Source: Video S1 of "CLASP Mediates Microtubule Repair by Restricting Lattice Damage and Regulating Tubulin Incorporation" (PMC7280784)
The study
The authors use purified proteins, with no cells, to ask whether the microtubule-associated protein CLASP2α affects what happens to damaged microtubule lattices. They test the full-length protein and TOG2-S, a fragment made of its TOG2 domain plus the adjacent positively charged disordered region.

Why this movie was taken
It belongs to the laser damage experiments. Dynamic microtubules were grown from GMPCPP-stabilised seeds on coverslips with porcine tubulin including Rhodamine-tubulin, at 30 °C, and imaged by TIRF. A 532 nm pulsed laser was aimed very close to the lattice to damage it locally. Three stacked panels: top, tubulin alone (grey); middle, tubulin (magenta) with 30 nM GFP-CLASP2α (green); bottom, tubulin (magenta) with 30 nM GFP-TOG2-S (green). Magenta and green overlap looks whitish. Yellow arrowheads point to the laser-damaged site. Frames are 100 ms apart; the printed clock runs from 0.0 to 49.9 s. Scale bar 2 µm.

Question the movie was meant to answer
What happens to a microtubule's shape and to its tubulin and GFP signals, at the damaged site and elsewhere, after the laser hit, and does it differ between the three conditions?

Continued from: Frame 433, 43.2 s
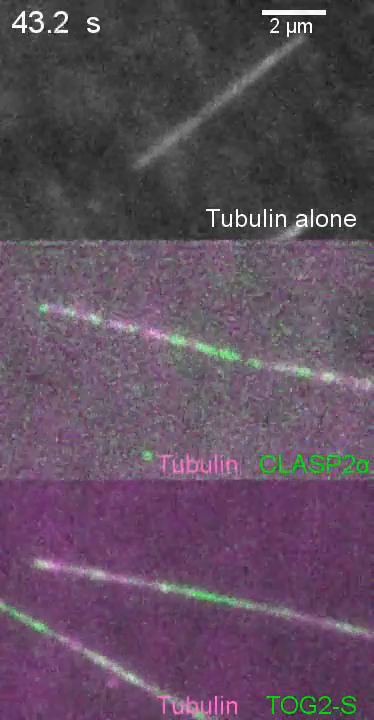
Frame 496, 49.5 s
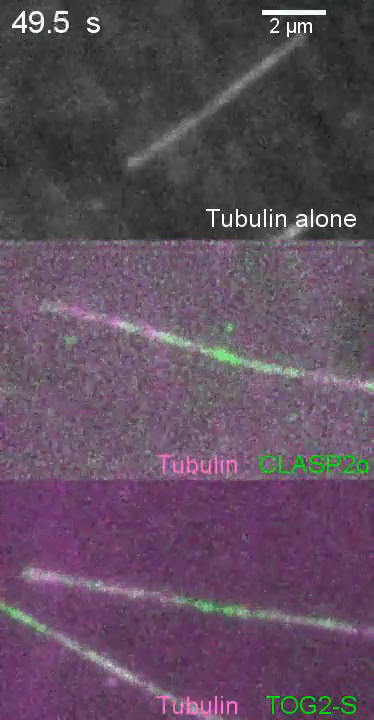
The CLASP2α-bound lattice keeps its recovered alignment for another six seconds. Its bend stays below about 10°, spread into a shallow curve by the end, far from the earlier hinge of nearly 30°. This strengthens the case for regained stiffness, probably through tubulin incorporation, though surface tethering remains possible. CLASP2α shifts from long patches to a compact focus at 49.5 s, with mixed tubulin and GFP signal reaching close to both sides. Binding sites may be closing as dimers return, but this focus has fluctuated before, and its centre remains tubulin-poor.

The TOG2-S microtubule also stays within a few degrees of straight. TOG2-S persists at the damage, looking patchier at 49.5 s, and gathers at the growing tip for about three seconds around 46.5 s, reaching nearly twice the shaft signal. The tip advances about 0.2 µm while the damaged site stays fixed, which is end growth rather than sliding.

Without either protein, the cut end extends by another 0.2–0.3 µm, about 1 µm in all since severing, along a shaft that does not slide. Regrowth is thus established, although most of the lost segment is still missing.

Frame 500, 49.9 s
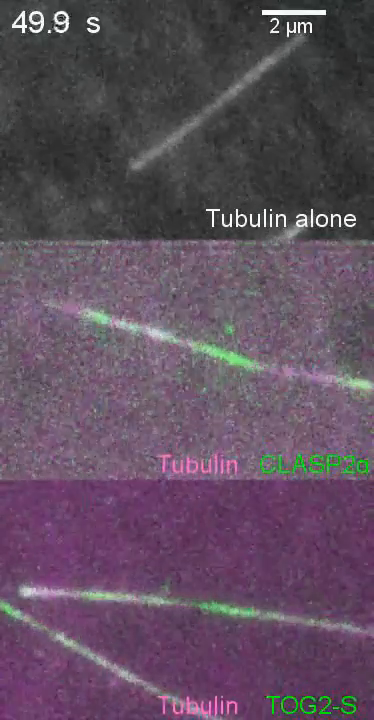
The CLASP2α-bound lattice stays joined and nearly straight to the end, bending by no more than about 8°, but its compact focus does not last. By 49.9 s CLASP2α again covers about 2 µm across the tubulin-poor stretch, while patches on the flanking shaft rearrange. This weakens my suggestion at 49.5 s that binding sites were closing as dimers returned; exchange and noise explain the brief shortening better.

The TOG2-S microtubule swings its free end about 0.6 µm in 0.4 s, yet the damaged stretch bends only a few degrees within a smooth curve. A load-bearing lattice therefore carries the motion, with TOG2-S still concentrated there.

Without either protein, the cut end does not shrink, but the roughly 1 µm it has regrown replaces only about a quarter of the lost segment. Both protein-bound lattices survived and ended nearly straight, probably through partial repair. Tubulin has returned only in part, so with one example each and uncertain laser dose, incorporation as the cause of straightening remains unproven.

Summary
Microtubules draw stiffness from laterally bonded protofilaments, so removing dimers mid-shaft creates a weak point that may sever, shrink or regain tubulin. Patchy CLASP2α and TOG2-S decorated all the lattice before damage (0.0 s).

Each hit left a tubulin-poor gap within 0.1 s of a panel-wide flash, probably the pulse: at about 5.2 s with CLASP2α or TOG2-S, at 7.2 s in tubulin alone, and at 3.7 s on an unmarked TOG2-S neighbour. The tubulin-alone microtubule hinged by 7.7 s and was severed by about 10.8 s; the fragment was gone by about 15 s. CLASP2α and TOG2-S were concentrated on their gaps when GFP imaging resumed (10.9 and 9.2 s), where bleached lattice probably persisted. The TOG2-S bend of 15–18° fell to about 4° by 17.3 s and was gone by 19 s. The CLASP2α joint bent to nearly 30° (22–24 s), straightened to about 5° by 36.9 s and stayed within about 10° to 49.9 s.

The severed tubulin-alone end stayed put from 8.8 to about 20 s, then regrew by about 1.1 µm by 49.9 s, roughly 2 µm per minute, while marks along its lattice stayed fixed.

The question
The movie answers this partly. The shape difference is clear. Without either protein, the damaged microtubule bent and broke (7.2–10.8 s), then only partly regrew from its cut end. With CLASP2α or TOG2-S, the damaged microtubules bent but stayed joined and ended nearly straight (49.9 s). GFP recruitment is also clear: signal was patchy along the shaft at 0.0 s, but afterwards about twice the flanking level at the CLASP2α gap and 1.5 times at the TOG2-S gap, and it persisted to the end.

Tubulin fell at every hit site and returned only in part. The CLASP2α gap shortened from about 2.0 µm (11–20 s) to about 1.5 µm (after 20 s) without its centre filling. The marked TOG2-S gap hardly changed at its centre. The TOG2-S neighbour's gap rose from about 0.15 to 0.65 of the flanking tubulin signal (11–35 s), and then held. Straightening therefore fits repair without proving that incorporated tubulin caused it. One marked microtubule per condition, with uncertain laser dose, probably several pulses at the CLASP2α site, and unknown tethering, cannot establish cause.

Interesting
1. The severed end paused for about ten seconds without shrinking, then regrew. In the study's companion severing movie, a cut end in tubulin alone instead shrank back to its seed at about 0.3 µm per second. The end here may thus be a minus end, a seed boundary or a re-capped plus end. I am confident of the regrowth, but not of the polarity. Polarity-marked or differently coloured seeds would tell.

2. The TOG2-S microtubule's tip moved about 1.5 µm farther from its damage between 11 and 49.9 s, and the CLASP2α tip about 0.6 µm by 45 s, while the damaged sites barely moved. Both ends were therefore growing, so damage does not stop addition at the tip. TOG2-S also gathered at its tip for about three seconds around 46.5 s. I am confident of the growth. Adding a second tubulin colour after damage would label new lattice at both tip and gap.

3. Tubulin returned most clearly at the TOG2-S neighbour's unmarked gap (about 24–33 s), with TOG2-S still bound; the length of its GFP stretch fluctuated rather than steadily shrinking. Dimers may have entered damaged lattice, or an exposed end may have grown across. I am fairly confident of the rise, less so of its size, because video compression distorts weak tubulin under dense GFP. Many sites, separate raw channels and tubulin-free controls would settle it.

